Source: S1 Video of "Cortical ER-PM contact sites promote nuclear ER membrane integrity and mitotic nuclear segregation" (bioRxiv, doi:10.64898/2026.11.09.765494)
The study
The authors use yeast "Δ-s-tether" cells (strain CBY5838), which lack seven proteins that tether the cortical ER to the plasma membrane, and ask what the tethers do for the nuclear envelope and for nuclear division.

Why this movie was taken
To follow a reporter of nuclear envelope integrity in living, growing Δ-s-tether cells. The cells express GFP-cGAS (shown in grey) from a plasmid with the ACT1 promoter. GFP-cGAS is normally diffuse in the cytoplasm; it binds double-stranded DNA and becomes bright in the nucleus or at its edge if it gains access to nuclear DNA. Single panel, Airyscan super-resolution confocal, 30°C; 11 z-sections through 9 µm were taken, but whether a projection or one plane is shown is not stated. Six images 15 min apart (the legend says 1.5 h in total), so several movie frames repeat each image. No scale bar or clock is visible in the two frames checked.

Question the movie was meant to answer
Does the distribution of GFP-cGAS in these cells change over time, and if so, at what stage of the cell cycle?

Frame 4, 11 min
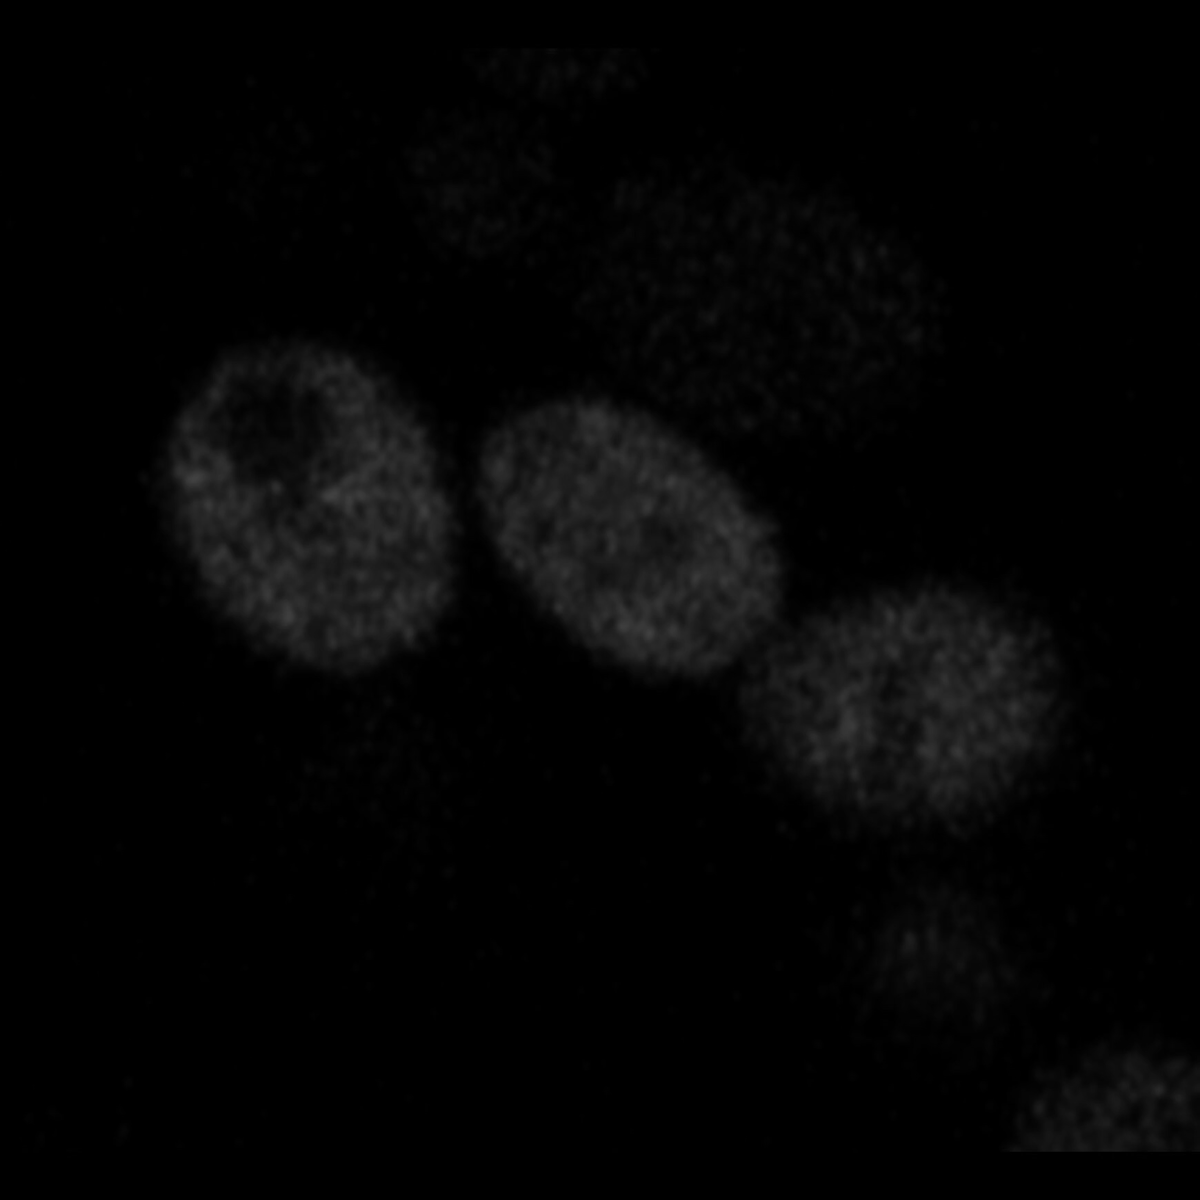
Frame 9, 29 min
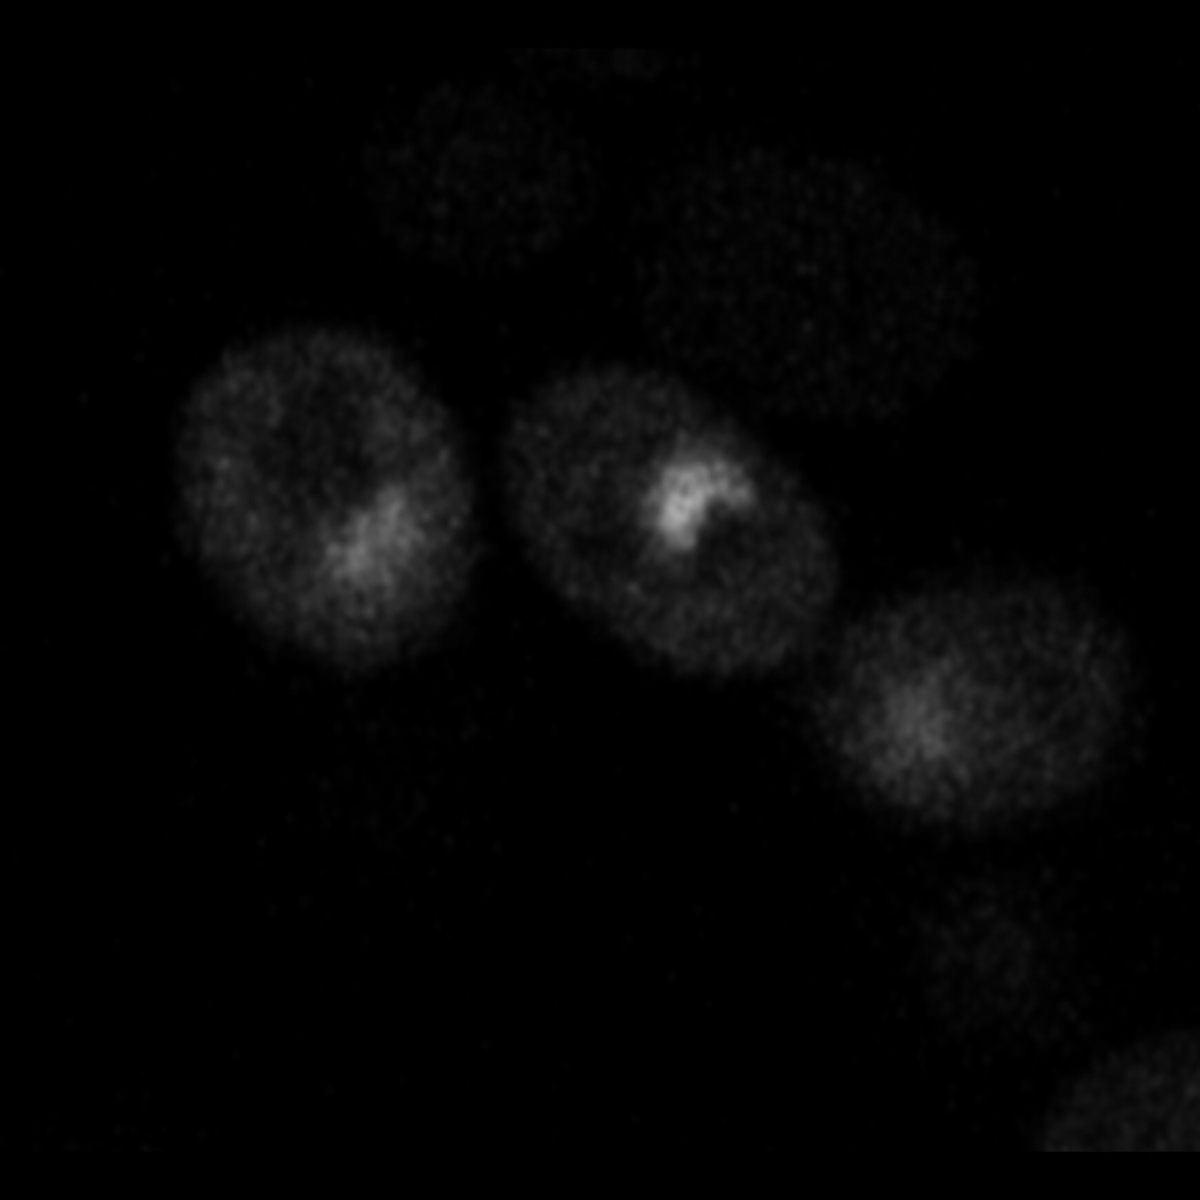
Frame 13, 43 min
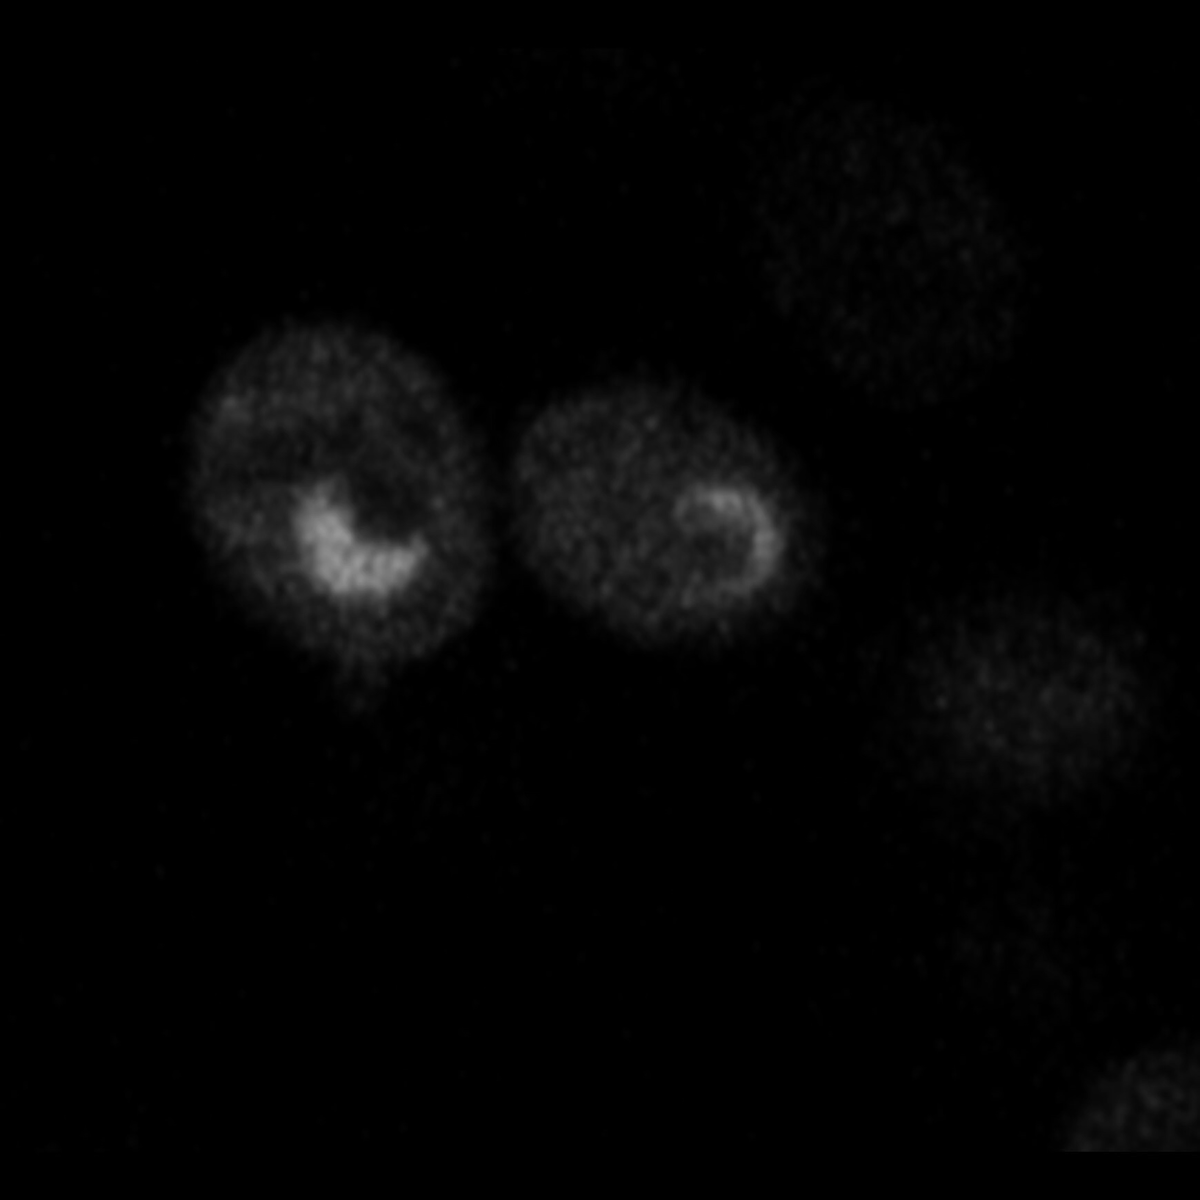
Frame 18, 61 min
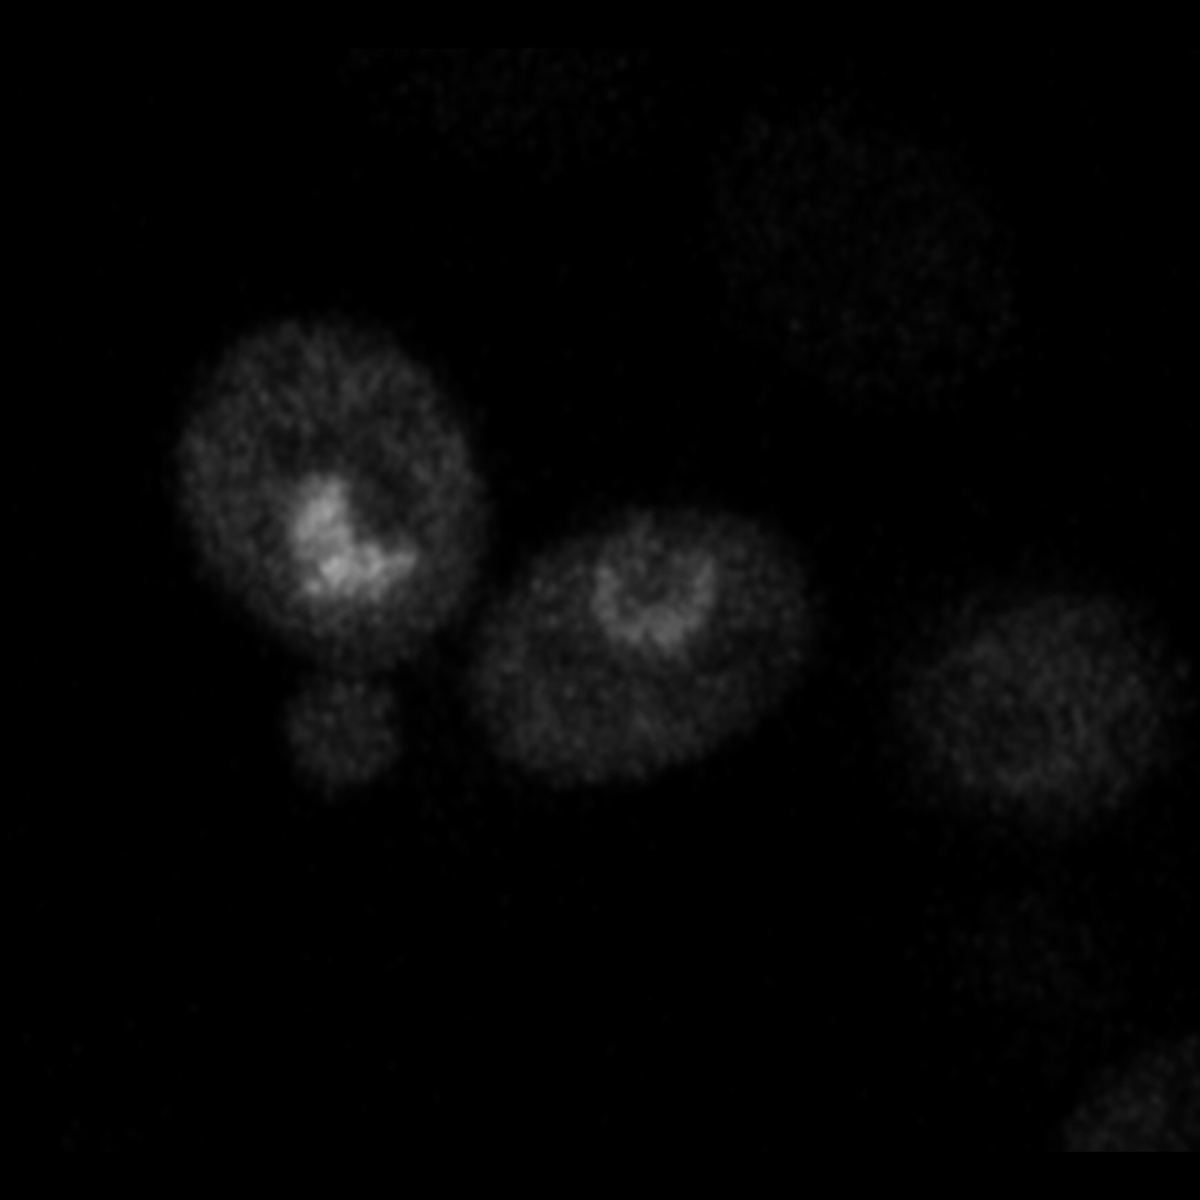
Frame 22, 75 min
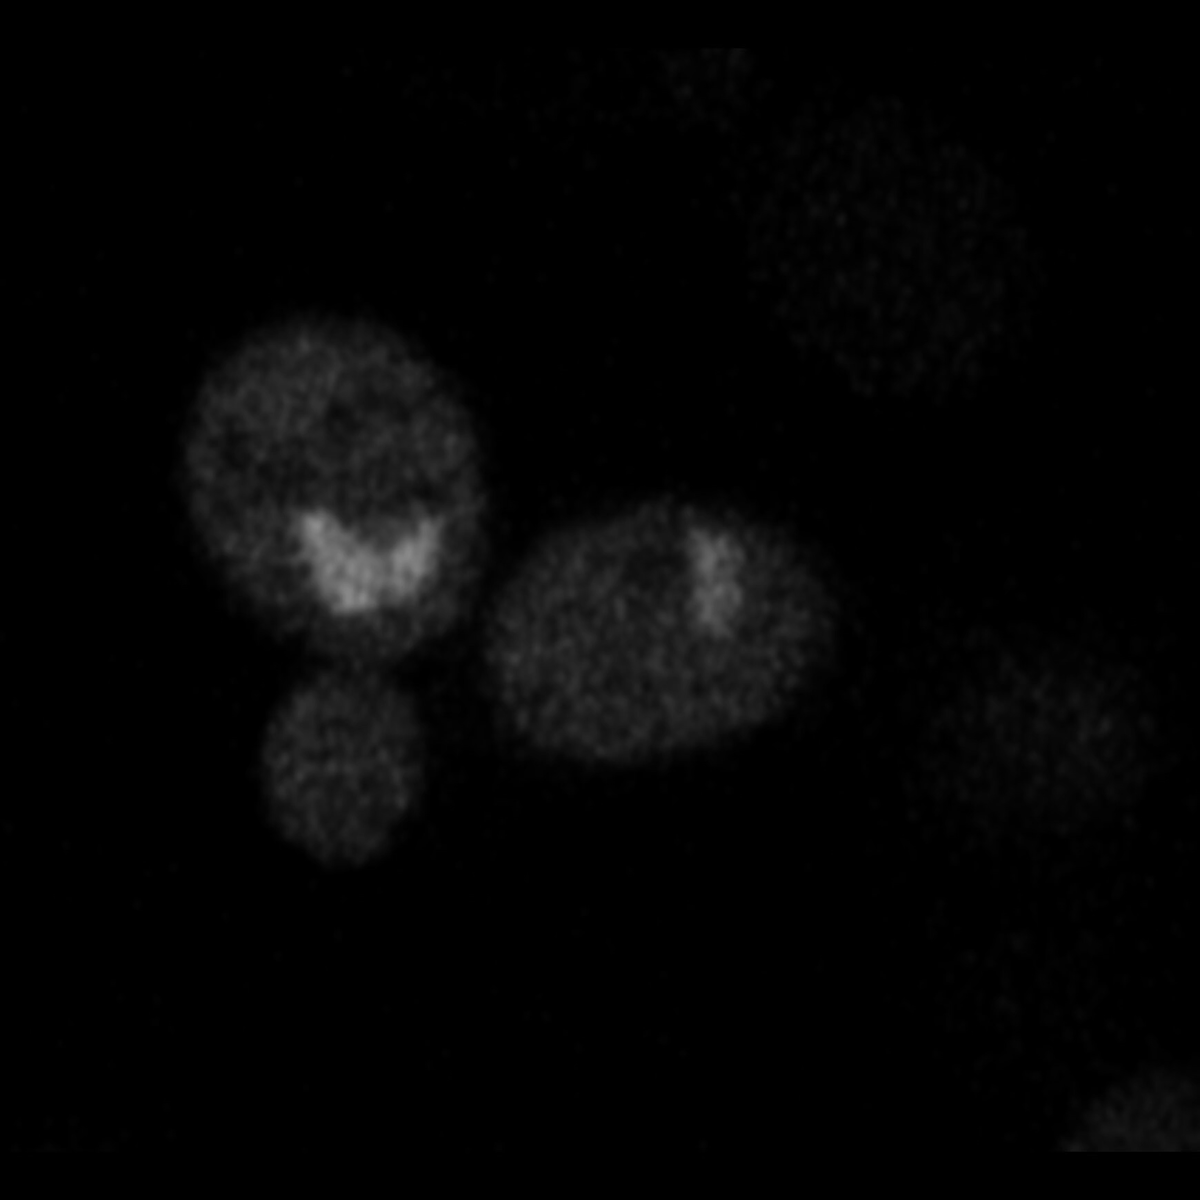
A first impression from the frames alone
GFP-cGAS concentrates in the nucleus before the bud is obvious and long before nuclear division. Seen: this cell is diffuse at 0 and 11 min. It has an internal patch at 29 min with no clear bud, a dense cup with only a faint nub at 43 min, and a clear bud at 61 min. Established: yeast mitosis is closed, and its largest envelope shape change is anaphase elongation through the neck, which comes after bud growth. Inference: if the patch is cGAS on chromatin, the barrier failed around late G1 or early S, so stretching in the coming anaphase cannot be the trigger here. Possible causes include a defect left from the previous mitosis, faulty nuclear pore assembly, or poor lipid or ER supply to an envelope that is growing in interphase. The main weakness is depth: an earlier patch may lie outside the displayed section.

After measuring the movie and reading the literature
DNA sensor patch appears before a yeast bud
In one yeast cell lacking the tethers between its inner membrane network and its surface, a DNA-sensing protein gathered in what is probably the nucleus one image before a bud was visible, which the paper itself shows; whether the protein had just entered or the nucleus had just come into view is unsettled.

The test that would settle this, earlier z-planes with a DNA marker, cannot be run, and one partial substitute came out against the simplest reading. If cGAS is kept out of an intact nucleus, the place where the patch will form should look dim beforehand. It does not in any of three cells: 1.08, 0.99 and 1.02 of the cell median just before onset. Either the nucleus was outside the section, it moved, or cGAS was already inside but unconcentrated.

The reader's sequence itself is right. In the far-left cell the brightest nucleus-sized spot is 1.23-1.24 times the median in the first two of six real images, then 2.67, 3.75, 3.20 and 3.00. No bud is seen in the third image, a 43-pixel nub in the fourth and a bud up to 114 pixels wide in the fifth. That is one of one cell seen to form a new bud; the lead is about 0-30 minutes (inference).

Depth remains the main doubt. The picture behaves as a thin section, and the right cell loses its patch as its section halves. In the left cell the outline (0.94) and interior (0.67) match across onset, but the interior match is only 0.24 and 0.06 in the other two cells. I put new entry at about 55% and a nucleus or patch previously out of view at about 35%.

Three of three well-sectioned cells switch on in the same interval, and the middle one shows no bud afterwards. This counts against a trigger tied to bud emergence, which I put at about 20%. A shared plane shift or a shared imaging stress would explain it; neither is tested. What stands is narrow: in this one cell the patch was there before the visible bud, so the anaphase still to come did not cause it. Earlier mitotic damage is possible, and the paper's Fig 1H shows a ruptured anaphase nucleus in this strain. Chromatin binding, rupture and mechanism are inferred. Static frequencies and rescue support general fragility in Δ-s-tether cells independently of this movie.

The paper already reports the observation. S1 Figure marks this cell, the legend calls it unbudded, and the Results draw the anaphase conclusion. Lipid-linked rupture in budding yeast is also known. What I did not find in the passages read is the shared onset and the missing nuclear shadow, both reasons for caution about this movie as evidence on cell-cycle timing.

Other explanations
1. The nucleus or an earlier patch lay outside the displayed section. About 35%. For: section-like display (vacuole holes; the lower small cell nearly vanishes from frame 1 to 4; the right patch vanishes as its section shrinks); no nuclear shadow before onset, 0 of 3 cells; all three appear together. With 59% positive, three negative nuclei by chance is about 7% (inference, assuming independence). Against: left-cell interior match 0.67; no patch in either of two left-cell sections (frames 1 and 4, interior correlation 0.17, so probably different planes).
2. Real entry in all three cells caused by imaging or mounting stress. About 12%, within the new-entry reading. For: 3 of 3 together, 488 nm stacks of 11 sections. Against: static cultures are already strongly positive; no dose or wild-type movie test exists here.
3. Damage inherited from the previous mitosis, leaking later. Not testable; the jump within one interval fits sudden better than slow entry.
4. Leaky or misassembled pores and no tear. Not testable; Chm7 overlaps about half of cGAS-positive cells (Fig 3B), which signals envelope damage without fixing its type.
5. cGAS already inside but not yet concentrated on DNA. Fits the missing nuclear shadow; otherwise untested.
6. Duplicate frames, saturation or display scaling: rejected as causes.
Persistence does not show a lasting hole, since bound cGAS may remain after sealing (inference).

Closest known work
Nearest: the source preprint 10.64898/2026.11.09.765494 (opened): same cell, same order, same anaphase argument. Left as new: only the caveats that 3 of 3 cells switch on together and that no nuclear shadow precedes the patch.
PMC10495262 (opened, passages): budding yeast with saturated lipids; envelope gaps, and a 230 kDa cytoplasmic reporter in the nucleus of about 45% of cells. Same kind of lipid-linked failure; different cause and reporter, and no bud-emergence alignment in passages read.
PMC6461442 (opened, passages): apq12Δ chm7Δ budding yeast ruptures by electron microscopy, discussed with interphase pore assembly. Different mutant; no cGAS result in passages read.
PMC11253665 (opened, passages): fission yeast Lem2/Bqt4 loss leaks nuclear protein; phosphatidic acid at the envelope. Different organism and marker.
PMC7264229 (abstract in search only): Lem2/Lnp1 loss leaks nuclear proteins, fission yeast.
PMC5983861 (abstract in search only): origin of Δ-s-tether cells.

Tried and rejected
Bud hidden by contrast at frame 9: none in the section shown. Section change as the cause of onset: disfavoured in the left cell by outline and interior match, but not excluded; weak match in the other two. Nuclear shadow before onset: not found, 0 of 3 cells, although vacuole holes are detected. Cytoplasmic depletion as proof of entry: dropped, because the median also falls before onset and recovers in the left cell. Duplicates and saturation as causes: rejected. cGAS in S2 and S3: absent.

